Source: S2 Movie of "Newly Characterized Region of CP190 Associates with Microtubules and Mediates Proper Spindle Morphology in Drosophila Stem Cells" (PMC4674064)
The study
CP190 is found in the nucleus in interphase, where it acts as a chromatin insulator, and at centrosomes and the spindle in mitosis. The authors study its N-terminal region, a BTB domain followed by a linker, in cultured cells, in vitro and in flies.

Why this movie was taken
To follow microtubules through mitosis in a mutant. It shows a neuroblast (neural stem cell) in a dissected third-instar larval brain, carrying cp190ΔL (linker deleted from the endogenous gene by CRISPR) over a deficiency removing cp190. The control, in a separate movie, is cp190ΔL over the TM6 balancer. The single grey channel is GFP-tubulin (microtubules), imaged live; neighbouring cells may be in view. One panel, 75 frames. The printed clock is min:s relative to nuclear envelope breakdown, from -05:00 to 32:00, so about 30 s per frame. The scale bar is probably 5 µm, as in the matching figure; the movie caption does not say.

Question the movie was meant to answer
How do the spindle and centrosomes look and behave through division when CP190 lacks its linker?

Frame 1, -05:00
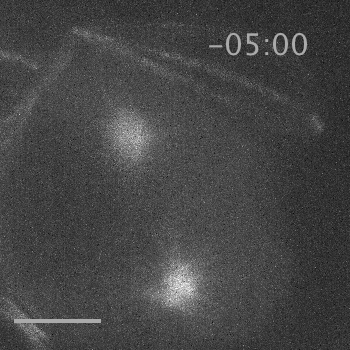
The neuroblast is a stem cell in late prophase, about five minutes before its nuclear envelope breaks down, and it has already built two separate microtubule asters. In fly neuroblasts generally, one centrosome stays an active microtubule-organising centre through interphase; the other stays inactive until mitotic entry (PMC7433902). Once the envelope opens, microtubules from both asters and from around the chromosomes form a bipolar spindle, which aligns with cell polarity and divides the cell into a large renewed neuroblast and a small ganglion mother cell.

CP190 is nuclear in interphase and joins centrosomes and spindle in mitosis. Here the only zygotic cp190 gene encodes the linkerless protein, so the test is whether asters, spindle and division cope without that region.

GFP-tubulin marks two asters roughly 9 µm apart if the bar is 5 µm, so the centrosomes have come apart, but perhaps not fully. A round tubulin-poor area about 7 µm across, probably the intact nucleus, lies wholly to one side of the line joining them, its centre about 5 µm off it. In this plane the asters therefore sit about 80 degrees apart around the nucleus rather than facing each other across it, unless depth hides part of the separation. The lower aster is brighter and tighter, from unequal nucleation or just focal depth. The thin bundles around the edge probably belong to neighbouring or ensheathing cells.

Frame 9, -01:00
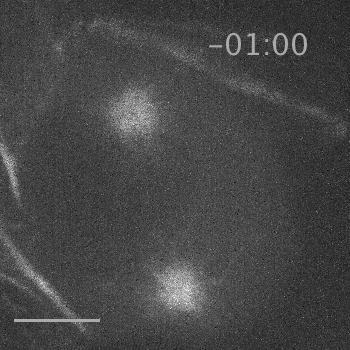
The neuroblast is still in prophase, with its two centrosomes held apart but both on the same flank of the nucleus. The upper aster's GFP-tubulin catches up with the lower one's by about -03:30, then falls back to roughly four fifths of it by -01:00, without becoming more compact. A rise and fall within a few minutes fits passing in and out of focus better than steady recruitment of pericentriolar material, so the inequality is no evidence of a defect.

The asters do not separate steadily. The lower one stays nearly still while the upper moves outward, back toward its partner, then outward again, leaving them about 10.5 µm apart if the bar is 5 µm. Neighbouring bundles move in step with it but less than half as far, so tissue movement explains only part; dynein at the cortex or nuclear envelope probably pulls on its microtubules as well.

The tubulin-poor area beside the asters remains dim and free of spindle fibres, consistent with an intact nucleus, and its centre is still 4.5 to 6 µm off the line between them. The linkerless CP190 neuroblast thus maintains two focused asters, but by -01:00 they do not face each other across the nucleus in this plane.

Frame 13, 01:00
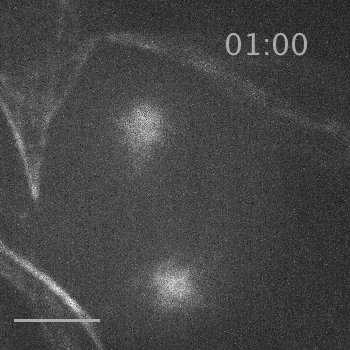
The neuroblast passes nuclear envelope breakdown at 00:00 by the clock and begins the switch from separate asters to a spindle. Until -00:30 the round area beside the asters held about 10% less GFP-tubulin haze than the cytoplasm on the other side; the difference nearly vanishes at 00:00, and by 01:00 that area is slightly the brighter, as expected if soluble tubulin enters the former nuclear space. This supports both the clock's zero and the reading of that area as the nucleus.

By 01:00 the upper aster has a faint tail reaching inward. These are probably its first microtubules growing toward the chromosomes, which are unlabelled here, while the lower aster shows no clear equivalent. No spindle yet joins the two, which is not surprising one minute in; a difference in focus could also explain why only one side shows a tail.

The asters stay about 9.5 to 10.5 µm apart if the bar is 5 µm, the upper one again moving in and out more than the lower. Both remain focused, so removing the linker has not visibly scattered the poles at this step. The bundles in neighbouring or ensheathing cells shift too, so part of this motion may be tissue drift.

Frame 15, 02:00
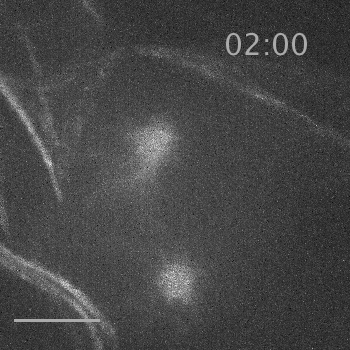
The neuroblast is starting to build a spindle, so far mainly from the upper pole. That aster's inward tail has become broader and brighter, and from it a faint GFP-tubulin haze now fans into the former nuclear area. This strengthens the earlier reading that the pole is growing microtubules toward the chromosomes, probably joined by some nucleated near the chromatin. The lower aster has become rounder and more compact, with no clear fibres facing its partner. Its half-spindle may lag, or lie outside the focal plane.

The poles also draw together, from about 9.5 to 8.3 µm if the bar is 5 µm, mostly because the upper one moves inward. With the nuclear envelope open, early chromosome attachments and inward-pulling motors such as kinesin-14 could draw them closer. Surrounding bundles shift in a similar direction, so tissue movement or tilt may contribute. Both poles remain focused; this lopsided start alone cannot be blamed on linker loss.

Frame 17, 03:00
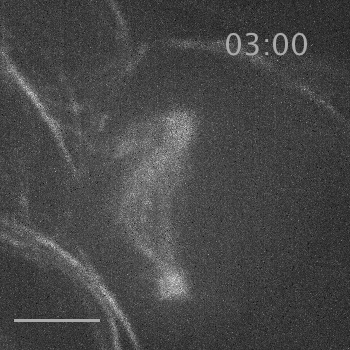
The neuroblast has joined its two asters into one bipolar spindle, about three minutes after envelope breakdown. The upper half-spindle fans out further first, and faint fibres rise from the lower pole by 02:30. By 03:00 GFP-tubulin runs continuously from pole to pole, so the lower half-spindle was late or out of focus, not missing. Linking within about a minute fits centrosomal microtubules capturing chromosomes and meeting fibres nucleated near chromatin.

The poles first draw closer, to about 7.8 µm, then part to about 9.4 µm if the bar is 5 µm. Sliding of antiparallel microtubules by kinesin-5 could push them apart once they overlap, though the upper pole moves roughly with the surrounding bundles, so tissue shift contributes.

The spindle is bowed to one side, and a separate arm splays from the upper pole. This could be fibres reaching unaligned chromosomes, or astral microtubules. Both poles stay focused, so the linker is evidently not essential for bipolarity here; whether the bend reflects its loss is unclear.

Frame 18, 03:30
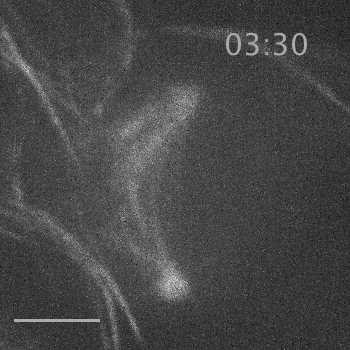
The neuroblast is sorting its new spindle into bundles, as expected in prometaphase when kinetochore fibres and overlapping microtubules become stabilised. The GFP-tubulin haze of 03:00 has resolved into strands. Two roughly parallel ones now descend from the upper pole and thinner ones rise from the lower pole. The upper pole's side arm has persisted, brightened and straightened, ending bluntly about 4 µm from the pole if the bar is 5 µm. That makes a kinetochore fibre more likely than loose astral microtubules, but the chromosomes are unlabelled.

The poles part from about 9.4 to 10.9 µm, nearly all through movement of the upper one. It appears to outrun the surrounding bundles, so tissue drift probably explains only part; kinesin-5 sliding or cortical pulling could supply the rest.

The spindle remains bowed, more sharply than before. Uneven attachment could bend it, or its other side may lie out of focus. The lower pole stays tight and the upper looks more diffuse, with no clear splitting of either.

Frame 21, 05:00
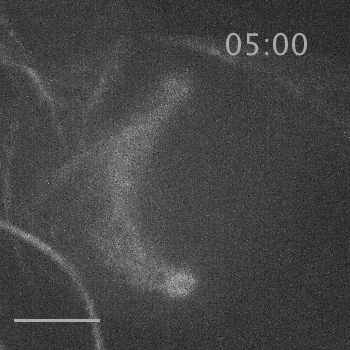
The neuroblast is consolidating its spindle, still in prometaphase: the separate strands merge by 04:30 into one thick band of GFP-tubulin running between the poles. The lower half fills in most, catching up with the upper. The upper pole's side arm becomes indistinct as the band thickens, as expected if it was a kinetochore fibre drawn into the main bundle, though a focus change could also hide it. A faint line reaching outward from the upper half at 05:00 may instead belong to a surrounding cell.

The poles part slightly, to about 11 to 11.5 µm if the bar is 5 µm, yet the spindle does not straighten; its middle bulges to about 3.3 µm off the pole-to-pole line. The bulge points toward the side where the nucleus lay in prophase, wholly off the line between the asters. The likeliest reading is that the centrosomes had not reached opposite sides of the nucleus, so fibres bend toward chromosomes lying off the axis. The persisting bow makes a brief assembly stage less likely, but one cell cannot tie it to linker loss. The lower pole remains tight; the dimmer upper one shows no clear splitting.

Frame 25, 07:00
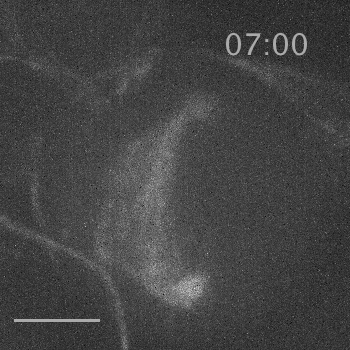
The neuroblast is still in prometaphase or early metaphase, seven minutes after envelope breakdown, and it is broadening its spindle rather than separating chromosomes. At 05:30 the lower half resolves into two strands that converge on the pole, then blur together again. A fainter GFP-tubulin layer spreads along the convex side and by 07:00 arcs toward the lower half. The outward line of 05:00 now seems more likely to be part of this layer than a surrounding cell's fibre, although overlap in depth is not excluded. These may be kinetochore fibres holding chromosomes off the main axis.

The main band's bow eases from roughly 3.5 to 2.5 µm, while the poles come slightly closer, to about 10.8 µm, if the bar is 5 µm. Much of the sideways shift is shared with the surrounding bundles, so it is probably tissue drift.

From 06:00 the lower half bends sharply just before its centrosome, which sits to one side. Cortical pulling on astral microtubules or weak centrosome-to-spindle anchoring could do this; tilt could too. The two remain connected, so detachment is not shown.

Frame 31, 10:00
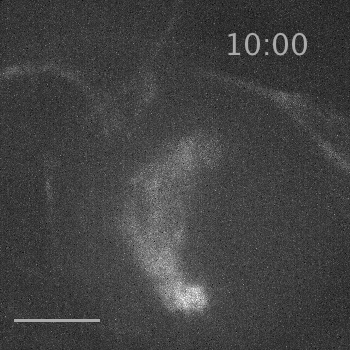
The neuroblast is gathering its spindle fibres into one tighter array and focusing them onto the lower pole, while the upper pole becomes bent; there is still no sign of anaphase at ten minutes. The outer GFP-tubulin layer first sharpens into a strand. At 08:30 to 09:00 this strand ends beside the lower centrosome without clearly joining it, then it merges with the main band by about 09:30. By 10:00 the lower half tapers into the centrosome and the sharp bend there has eased, so that offset looks reversible rather than the start of detachment. Asp, which focuses neuroblast poles and holds centrosomes to them (PMC10047693), perhaps helped by dynein or Ncd, probably gathers the fibre ends.

From about 07:30 to 08:00 the upper end develops its own hook: the fibre ends turn sharply to reach a dim centrosome lying to the same side as the lower one. They remain joined. Both centrosomes have now been seen off the fibre axis, which fits poles displaced from a chromosome-centred spindle as well as a weak link.

The poles approach from about 10.5 to 8.7 µm if the bar is 5 µm, mainly through the upper one. The spindle may be shortening as fibres pull on attached chromosomes, but a neighbouring bundle leaves focus after 09:00, so tilt could contribute. Unaligned chromosomes could be keeping the checkpoint active, but they are unlabelled.

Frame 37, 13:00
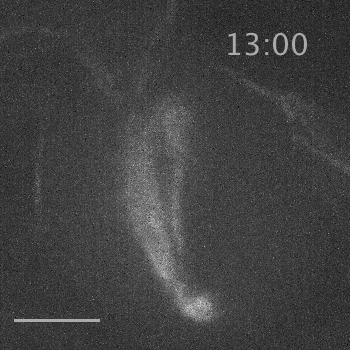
The neuroblast lengthens its spindle again, from about 8.6 to 11.6 µm if the bar is 5 µm, and straightens the upper end, still without clear anaphase at 13 minutes. Most elongation occurs in steps, around 10:30, 12:00 and 13:00, and only restores the length of 05:00. The earlier shortening was therefore reversible or partly tilt. Kinesin-5 sliding and cortical pulling could lengthen it, but one neighbouring bundle moves in the same direction as the upper pole, so tissue movement contributes.

GFP-tubulin resolves into a broad outer bundle and a thin, straighter inner strand that fades just short of the lower centrosome. These are probably two sides of the fusiform spindle. The hook linking the upper pole to the band disappears, while the outer bundle remains bowed.

At the lower pole, fibres taper into a narrow, angled neck but remain joined to the centrosome. Fibres still cross the spindle's middle, which fits metaphase, probably prolonged; the chromosomes' alignment is unknown.

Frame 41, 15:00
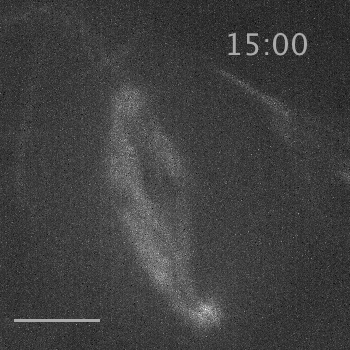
The neuroblast swings its spindle and stretches it to a new maximum, but it still shows no convincing anaphase 15 minutes after envelope breakdown. The poles part steadily, from about 11.6 to 13.3 µm if the bar is 5 µm, and the upper one shifts sideways by over 2 µm, turning the axis roughly 12°. The surrounding bundles move less, so drift explains only part. Cortical dynein pulling on astral microtubules probably turns the spindle, with kinesin-5 sliding helping to lengthen it.

The upper pole now lies more in line with the outer bundle, easing the bow. The inner strand has lost its clear pole-to-pole run: its lower part fades by 14:00, while the upper part persists as a thick GFP-tubulin bundle ending bluntly near mid-spindle. This is probably a kinetochore fibre, and the adjacent tubulin-poor gap may hold unlabelled chromosomes. Outer fibres still cross the middle, favouring prolonged metaphase over anaphase.

The lower half remains joined to its tight centrosome through an angled neck.

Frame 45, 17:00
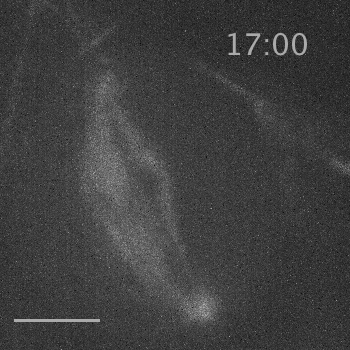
The neuroblast is opening its spindle into a two-sided fusiform array, probably still in metaphase at 17 minutes. The inner bundle no longer ends bluntly. From 15:30 a thin strand extends it, and by 16:30 GFP-tubulin runs past mid-spindle almost to the lower centrosome. The earlier blunt end therefore probably reflected fibres leaving focus, or a kinetochore fibre whose lower-half partner was hidden. The strand now bends near mid-spindle, where upper and lower kinetochore fibres might meet chromosomes in the enclosed tubulin-poor gap.

The outer band becomes broader and more diffuse. Fibres still cross the middle on both sides, so elongation alone does not signal anaphase: the poles part steadily from about 13.2 to 14.3 µm if the bar is 5 µm. Kinesin-5 sliding or cortical pulling could do this, although the neighbouring bundle moves sideways almost as much as the upper pole, so tissue shift contributes.

The upper end tapers into its pole; the lower pole softens, perhaps from defocus, but stays single. Linker loss has not broken bipolarity.

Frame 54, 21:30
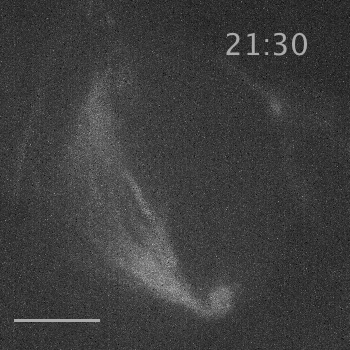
The neuroblast is still holding its spindle without clear anaphase at 21:30, but the spindle first comes close to straight and then bends again. The two-sided array slowly straightens until 19:30 to 20:00, when its middle lies only about 0.7 µm off the pole-to-pole line if the bar is 5 µm. From 20:30 it bows once more, to about 3 µm by 21:30, toward the same side as before. The straight interval shows that the bow is not fixed.

The ends bend with it. By 21:00 the lower half thickens and brightens in GFP-tubulin, and by 21:30 its fibres converge on their own tip, then hook sharply round to the centrosome, over 1 µm to one side; a dim upper pole also appears to the same side of its fibres. Tissue drift could carry the whole spindle, but not create these bends. The earlier offset had eased by 10:00, so its return fits a weak fibre-to-centrosome link, with Asp, dynein or Ncd gathering fibre ends while cortical pulling moves the centrosomes separately. A clear connection remains, so this is not detachment.

The poles approach to about 13.5 µm, then return to about 14.5 µm, so there is no lasting anaphase-like elongation. A thin, bright inner strand still crosses mid-spindle, favouring prolonged metaphase.

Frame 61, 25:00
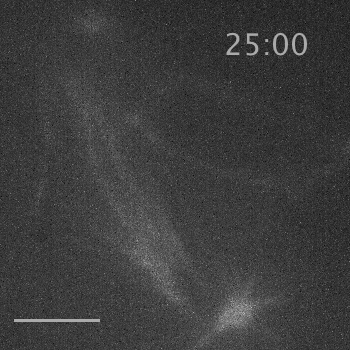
The neuroblast appears to have finally entered anaphase, beginning around 22:00 to 22:30 and reaching late anaphase or early telophase by 25:00. Its poles part from about 14 to nearly 19 µm if the bar is 5 µm, at about 1.7 µm per minute until 24:00 and, unlike earlier stretches, with a change in spindle structure. From 23:00, fibres beside the lower centrosome thin out, leaving a tubulin-poor gap, while the interior bundle persists. Probably kinetochore fibres shorten as unlabelled chromatids reach the pole, and antiparallel central-spindle microtubules remain.

The spindle enters anaphase strongly curved. By 22:30 to 23:00 it forms a wide C whose middle lies nearly 4 µm off the pole-to-pole line, the deepest bow so far. The lower hook eases at 22:00 to 22:30 because the lower half swings round into line with the centrosome, not because the spindle straightens. The centrosome is still joined then; the new gap alone cannot establish detachment. It then becomes a star with long astral microtubules, as expected when Cdk1 activity falls.

From 24:00 a faint bundle on the spindle's inner side lies much closer to it, perhaps following an ingressing furrow. Wild-type neuroblasts exit mitosis about 6 to 7 minutes after breakdown (PMC4660220), and the control cell in this study starts anaphase at about 08:00, so this cell is roughly 14 minutes later.

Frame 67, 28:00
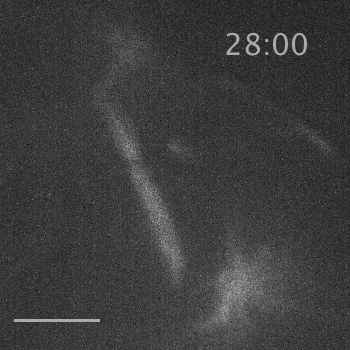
The neuroblast is now in telophase: its central spindle is being squeezed into a thin rod, which makes the anaphase call at 22:00 secure. Between 25:00 and 28:00 the broad interior band of GFP-tubulin narrows from about 2.5 to 1 µm if the bar is 5 µm, brightening and straightening. An unlabelled contractile ring is probably constricting around it, while kinesin-6 and PRC1/Feo bundle its antiparallel fibres.

From about 27:00 a narrow dim notch crosses the rod, about a third of the way from its upper end, probably the midzone where the furrow squeezes the bundle hardest. The dark midbody zone familiar from antibody staining comes from blocked antibody access (PMC10047693), so it need not explain a notch in GFP-tubulin. Its position suggests an unequal cut, with the smaller daughter at the upper pole, though cell outlines are not directly labelled.

The rod has straightened, but neither aster lies on its line: both sit to the same side, by about 3.5 µm at 26:30 and 2 to 2.5 µm by 28:00. In the control cell the central spindle and visible aster stay in line. A reforming nucleus could fill the gap between rod and lower aster, but the sideways offset looks like the earlier misalignment carried into telophase. The lower aster spreads more than the fainter upper one, as fly neuroblasts usually show. The poles approach from about 18.5 to 15 µm, perhaps as the daughters round up.

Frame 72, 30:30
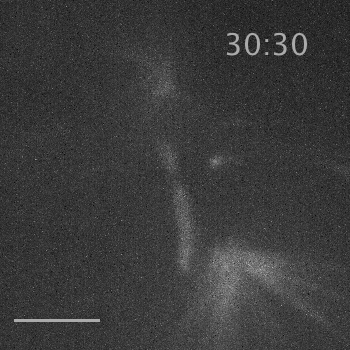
The neuroblast is in late telophase, taking its central spindle apart from the ends while the midzone link persists. The rod of GFP-tubulin shortens from roughly 11 to 7.5 µm if the bar is 5 µm, on both sides of the notch, and fades by 30:30. This fits depolymerisation of fibres outside the overlap protected by PRC1/Feo, though tilt could contribute. The notch narrows into a thin neck, probably at the midbody, but the two halves still line up, so abscission is not shown.

The poles approach from about 15.5 to 11 µm. Measured from the notch, the lower one moves inward most; the notch and a nearby tubulin spot shift sideways together, so that part is probably drift.

The lower aster changes from a star to two long bundles reaching away from the rod, probably an interphase-like array. The gap between it and the rod shrinks to about 2 µm, weakening my suggestion that the reforming nucleus fills it. The upper aster stays faint.

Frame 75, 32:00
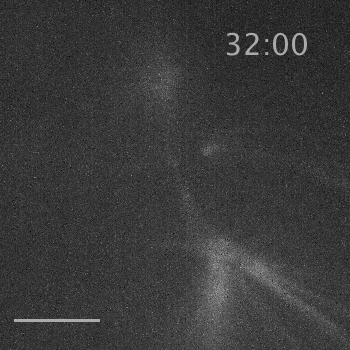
The neuroblast has nearly finished dismantling its central spindle as it leaves mitosis. The GFP-tubulin rod thins and fades from 30:30 to 32:00, leaving only a faint, broken strand. The nearby lower aster stays bright, so bleaching alone is unlikely, though defocus could add to the loss. The notch is no longer distinct by 32:00; abscission typically comes later and is not shown.

From 31:00 a weak haze links the strand's lower end to the aster, so the earlier gap has largely closed. The poles stop approaching, holding at about 11 µm if the bar is 5 µm. The lower aster first shows several fibres, then one bundle sharpens into a long, straight arm by 32:00. Its microtubules are probably reorganising for interphase, perhaps around a nucleus in the dark wedge between the arms. The upper aster stays faint and diffuse.

Overall, this linkerless neuroblast built a bipolar but bowed spindle, entered anaphase late compared with the study's control cell, and reached late telophase. Whether the delay, bow and transient pole offsets reflect linker loss needs more cells of both genotypes.

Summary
A dividing neuroblast uses two centrosomes to build a bipolar spindle, separates its chromosomes, then remodels the microtubules into a central spindle while it is cut unequally. Here the only zygotic CP190 lacks its linker. At -05:00 GFP-tubulin marks two asters about 9 µm apart (if the bar is 5 µm), but the nucleus lies wholly to one side of the line joining them. The envelope breaks down at 00:00. The upper pole leads assembly, and fibres run from pole to pole by 03:00, forming a spindle bowed toward the former nucleus. Loose strands merge by 05:00. The spindle shortens to about 8.7 µm by 10:00, lengthens to about 14 µm by 17:00 and nearly straightens by 20:00, with fibres still crossing its middle, which suggests a long prometaphase and metaphase. It then bows again, with a hooked lower pole at 21:30. Anaphase probably begins at 22:00 to 22:30. From 25:00 to 28:00 the interior fibres compress into a rod, as expected if an unlabelled furrow constricts around them. By 32:00 only a faint strand remains and the lower aster has two long arms. Abscission is not shown.

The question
The movie answers this partly. It shows that this linkerless neuroblast forms a bipolar spindle (03:00) and reaches late telophase (28:00 to 32:00), with no clear pole splitting. The spindle's shape looks abnormal: it bows by up to 3.5 µm at 05:00 to 06:30, by only 0.7 µm at 20:00, and by nearly 4 µm as anaphase starts. Fibres hook sharply to the lower centrosome at about 06:00 and 21:30, and to the upper one at about 08:00 to 12:00, but stay joined before anaphase. In telophase both asters lie 2 to 4 µm off the line of the central spindle.

The control cell differs in each respect. Its asters lie on either side of the nucleus, its spindle stays within about 0.7 µm of straight and 13.5 to 15 µm long from 02:30 to 07:30, and anaphase starts at about 08:00, some 14 minutes earlier. In the study's second mutant movie the asters remain close together after breakdown, bipolarity comes only at about 10:00, one centrosome comes away from the fibres from about 12:30, and anaphase starts at about 16:30 to 17:00. Two mutant cells against one control point toward poor centrosome placement, weak pole attachment and delay without the linker, but do not prove them; chromosomes and depth are unrecorded.

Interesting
1. The nucleus lies beside both asters in prophase, with the asters about 80 degrees apart around it, and the spindle later bows toward that side. Incomplete centrosome separation around the nucleus may cause the bow. Confidence is high in the geometry within this plane, moderate in the cause. Three-dimensional imaging with a nuclear envelope marker would test it.

2. Each centrosome hooks away from the fibre tips, then realigns. Centrosome-to-spindle coupling may be weak while the cortex pulls on astral microtubules; loss of Asp detaches centrosomes in fly neuroblasts (PMC10047693). Confidence is moderate in the bends, low in the cause. Imaging with Cnn and Asp markers, plus laser cutting of astral microtubules, could test this.

3. The spindle shortens, then lengthens by more than half before anaphase, which the control's does not. Unstable kinetochore attachments, with opposing kinesin-5 and kinesin-14 forces, could explain this and the delay, but tilt may exaggerate it. Confidence is low to moderate. Three-dimensional pole tracking with labelled kinetochores would help, and removing Mad2 would show whether the checkpoint causes the delay.

4. The lower aster turns into two long arms by 32:00, perhaps an interphase array spreading around a new nucleus or along the cortex. Confidence is high in the change, low in its meaning. Nuclear and membrane markers would distinguish these.

